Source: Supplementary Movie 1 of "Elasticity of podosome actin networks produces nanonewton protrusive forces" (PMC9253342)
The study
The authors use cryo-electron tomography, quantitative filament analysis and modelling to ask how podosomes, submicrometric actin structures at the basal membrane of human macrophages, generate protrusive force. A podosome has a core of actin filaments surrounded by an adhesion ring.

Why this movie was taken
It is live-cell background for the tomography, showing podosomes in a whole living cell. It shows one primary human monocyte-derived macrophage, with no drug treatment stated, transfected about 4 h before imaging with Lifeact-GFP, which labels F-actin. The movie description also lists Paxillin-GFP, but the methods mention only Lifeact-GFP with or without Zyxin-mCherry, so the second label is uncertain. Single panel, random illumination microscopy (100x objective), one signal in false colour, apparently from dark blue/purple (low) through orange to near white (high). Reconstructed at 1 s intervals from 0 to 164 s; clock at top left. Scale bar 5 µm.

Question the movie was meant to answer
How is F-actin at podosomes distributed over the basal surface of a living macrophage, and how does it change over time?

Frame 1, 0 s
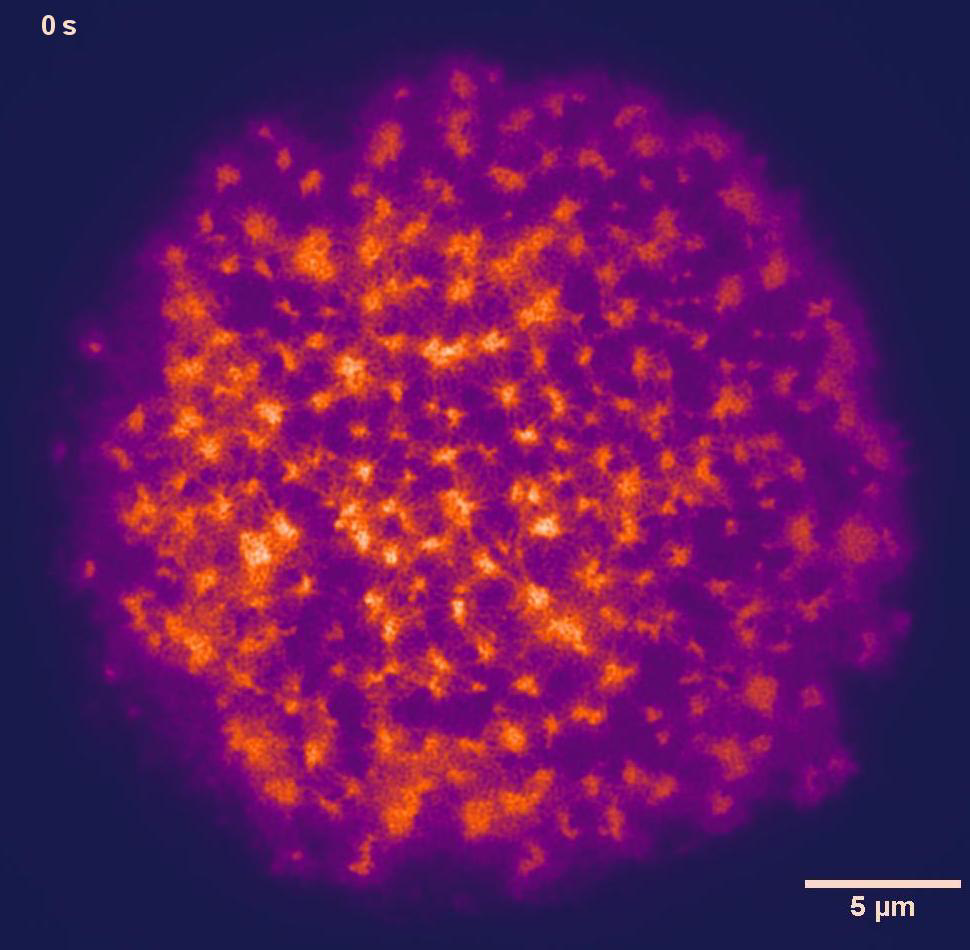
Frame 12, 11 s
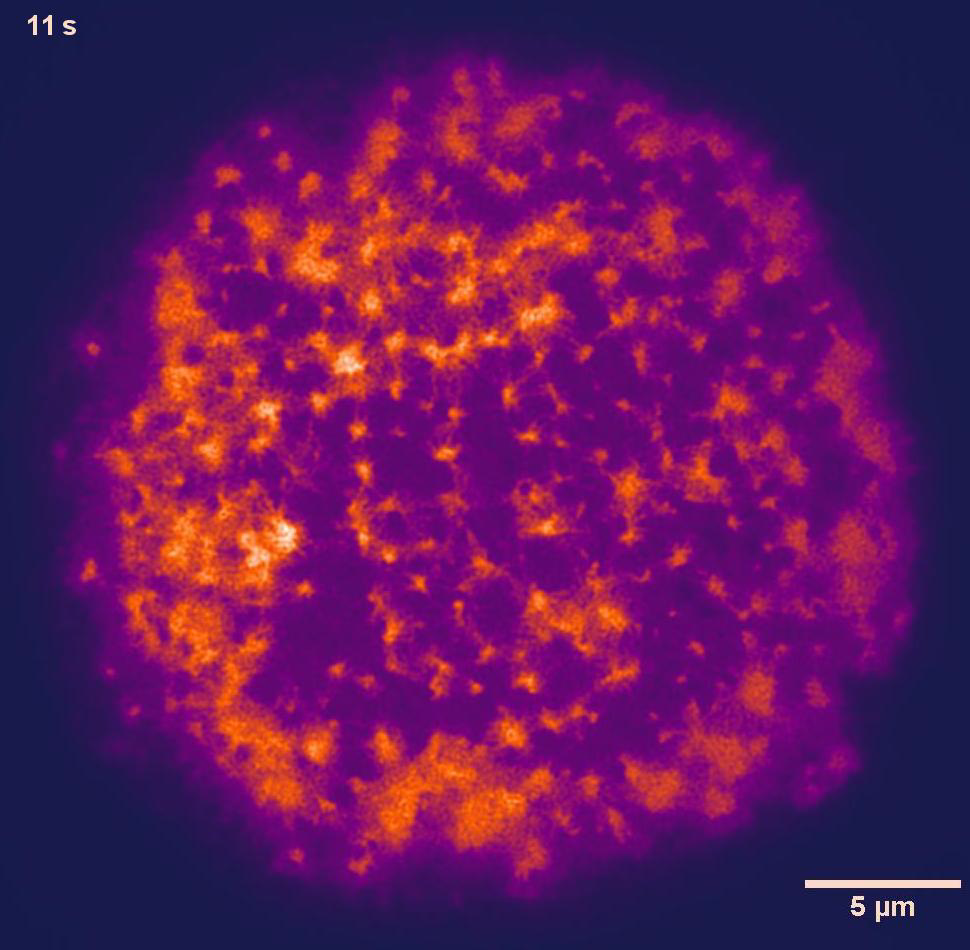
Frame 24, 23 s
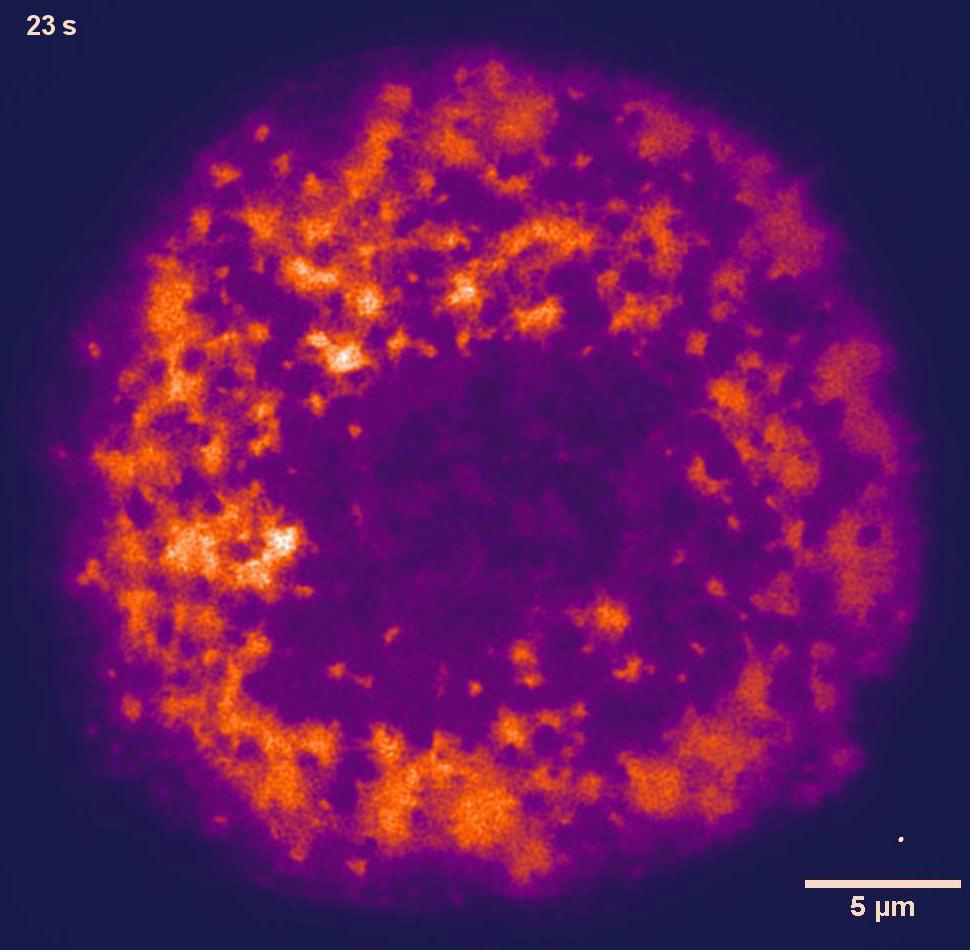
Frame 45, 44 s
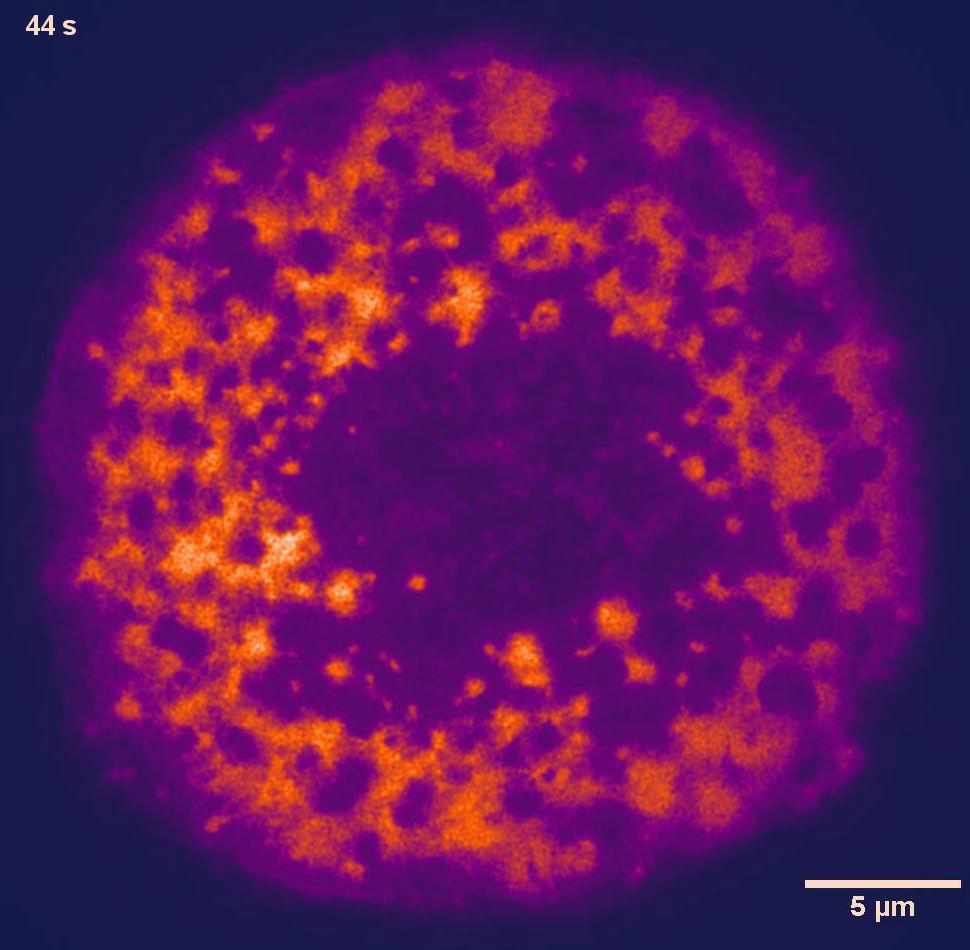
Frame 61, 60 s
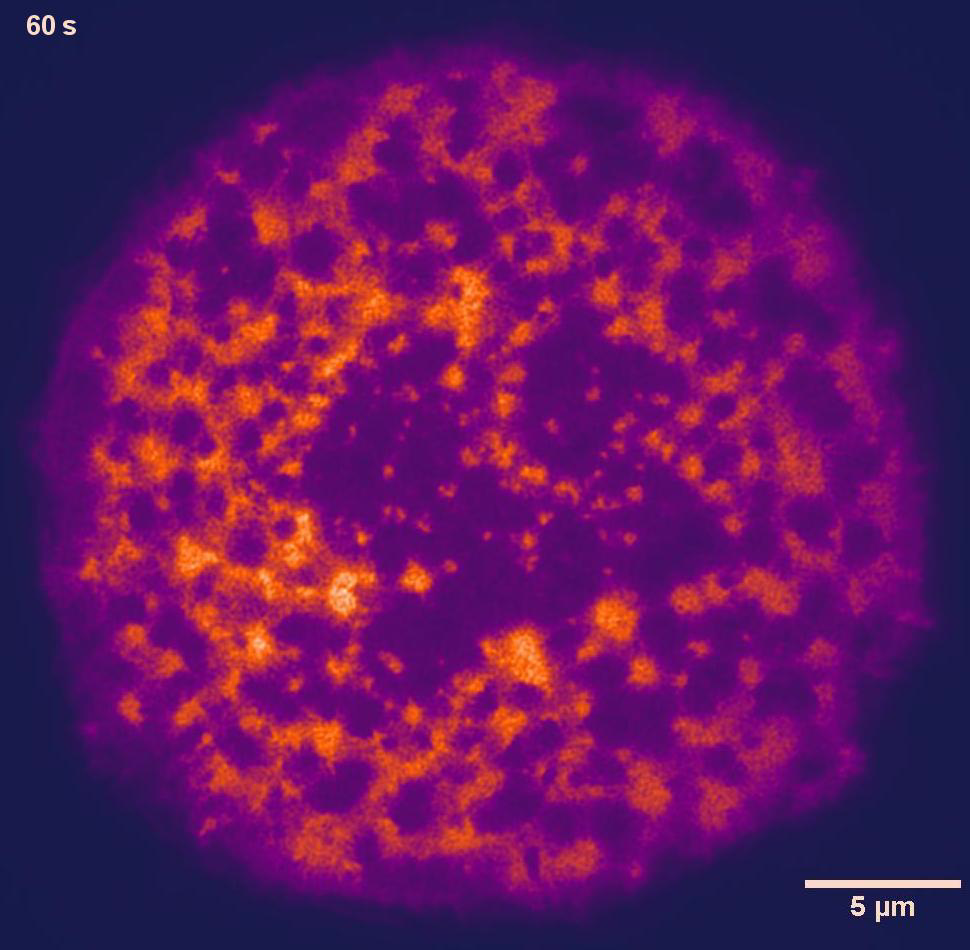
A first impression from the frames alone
A region about 14 µm across loses podosome cores and mesh together in about 20 s, nearly synchronously. Seen: the first actin-poor patch lies beside the brightest cluster by 4-9 s, the rest of the mid-cell thins in parallel, and cores shrink to points in place without moving. The notes measured a lead of only about 3 s from the middle of the zone to its edge. Established: podosomes normally turn over individually within minutes, and coupling reported in dendritic cells reaches only a few micrometres. Inference: the near synchrony suggests a cell-scale trigger (calcium or RhoA pulse, loss of nucleator activity, a drop in tension or support) rather than neighbour-to-neighbour spread. The sharp border suggests a membrane domain that was competent to respond. Membrane lifting remains possible.

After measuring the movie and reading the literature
Mid-cell macrophage podosomes vanish together, return elsewhere
In one untreated human macrophage, the actin-rich adhesion points in the middle of the cell and the mesh between them fade almost together within about 20 seconds, and the new ones that grow back over the next minute or so are not the old ones returning.

What cannot be tested comes first. This is one event in one of two live cells, with one actin label and no membrane, calcium or RhoA marker. The cause is unknown, and a local lift of the membrane that makes podosomes dissolve is not excluded.

The event itself is clear. The loss is under way when the movie opens: 98% of the affected area is dimming in the first 6 s. By 24 s a mid-cell zone of 95 µm², about 11 µm across, is empty, while the outer band keeps its texture, which argues against general defocus. Because that zone was chosen for having cleared, I repeated the timing on 279 cores chosen only at time zero. All 35 within 4.5 µm of the centre had lost half their intensity by 20 s, against 2 of 49 at 11-14 µm. Within 5 µm, 41 of 47 fell inside one 10 s window; shuffled times never gave more than 27. Cores fade where they stand.

Three results narrow the first reading. Timing is centre-first, from 11.5 s to 17 s over 6 µm, and over the whole cell neighbours within 3 µm share timing, so a fast outward spread remains possible beside a shared trigger. Second, the border separates areas that lose their mesh from areas that keep it. Cores on both sides lose prominence, typically by about 20 s even at 6-11 µm, and the band's pattern is unrelated to the start by 50 s. This looks like cell-wide turnover that is complete only in the middle. Third, band brightening cannot be read as displaced actin, because the frames may be normalised.

What returns is new. The later pattern is anti-correlated with the first (-0.37 at 130 s; null -0.01 ± 0.08), most strongly at zero shift. Intact podosomes lifted and lowered again would have matched. At 160 s 3 of 39 new mid-cell cores lie within 0.4 µm of an old one, against 28% by chance, but at 75 s it was 17 of 50, so avoidance of old sites is tentative and not special to the zone.

The other live movie shows no such event: largest gap 3.1 µm² against 90 µm². The source paper's text and all four figures do not show or mention it, nor do the supplements read. The nearest work opened describes cluster-wide patterns and re-formation after nocodazole in dendritic cells and waves with a 3 µm scale. Left as new, in one cell: spontaneous loss of a whole mid-cell field and its replacement by a different pattern.

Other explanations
1) Membrane lifts out of the optical section with podosomes intact and settles back: about 5%. Needed test (does the old pattern return?) was run and came out against it: correlation negative, minimum at zero shift at 130 and 160 s.
2) Membrane lifts or detaches and the podosomes dissolve because of it: about 20%. For: the zone's floor (5th percentile) falls from 85 to 35, below the band's 42-64. Against: cores are still sharp among mesh-free patches at 11-13 s. Decisive test cannot be run.
3) Fast travelling wave, outward from the mid-cell or from the south-west: about 13%. For: half-time rises from 11.5 to 17 s over 0-6 µm; short-range shared timing; early patch and mesh gradient. Against: no moving bright front seen; plane fit R² 0.12, about 3 µm/s; an abrupt jump to 34 s beyond 6 µm.
4) Global focus drift, splice, bleaching or display: under 2%. Band texture steady, frame differences smooth. The full-frame mean is flat to 0.5%, so frames may be normalised and brightening of the band cannot be read as moved actin.
5) Phototoxicity or transfection stress as trigger: cannot be tested; changes the meaning, not the event.

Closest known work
Nearest opened: PMC5062568 (passages read). Same: podosomes in one cluster behave collectively, and a dissolved cluster re-forms within minutes. Differs: dendritic cells; global dissolution there was caused by nocodazole; correlations otherwise short-range.
PMC10202956 (passages read): radial and random waves of podosome height, about 3 µm length scale, pattern lifetime about 5 min. Same: the short-range shared timing here (0.3-0.5 below 3 µm) is close to it. Differs: here cores and mesh disappear entirely over about 11 µm within about 20 s.
PMC12111861 (review, passages read): actin waves enclosing a distinct ventral domain in frustrated phagocytosis; oscillations over tens of seconds; podosome lifetimes 50-100 s in RAW264.7 cells. Differs: moving wave front and Fc-receptor activation.
PMC9189428 (passages read): monocyte traction and indentation come and go at the cell centre while actin puncta look scattered. Differs: no collective actin loss in the passages read.
Proag 2015 (not opened; via): first-neighbour synchrony below 2 µm. Abstract opening only: PMC4179490 (TLR-induced podosome disassembly), PMC2907310 (bistable actin cortex).
Left as new: the spontaneous, near-complete loss of a mid-cell field in an untreated macrophage and its replacement by a different pattern, in one cell.

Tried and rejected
Intact cores lifted and returned: rejected. Global defocus: band texture steady. Splice or repeats: none. Synchrony as a by-product of how the zone was chosen: partly true for the zone-selected spreads, but an unselected count still exceeds the shuffle (41 of 47 against at most 27). 'No neighbour coupling': held inside the zone but not over the whole cell, so withdrawn. Sharp border of a competent domain: not supported for cores, which lose prominence on both sides. Mesh-first loss: percentiles suggested it, fixed positions gave cores about 1 s earlier; no order claimed. Actin moving from centre to band: not testable, possible frame normalisation. Avoidance of old sites: 75 s 17 of 50, 90 s 11 of 47, 110 s 6 of 45, 140 s 7 of 44, 160 s 3 of 39 in the zone; band 47 of 183 to 23 of 150; null about 27%. Not significant at 75-90 s, borderline at 140 s in the zone (P = 0.05), and the time points are not independent. All ten searches were spent, an eleventh was refused; absence in print rests on open-access abstracts and passages of four papers.

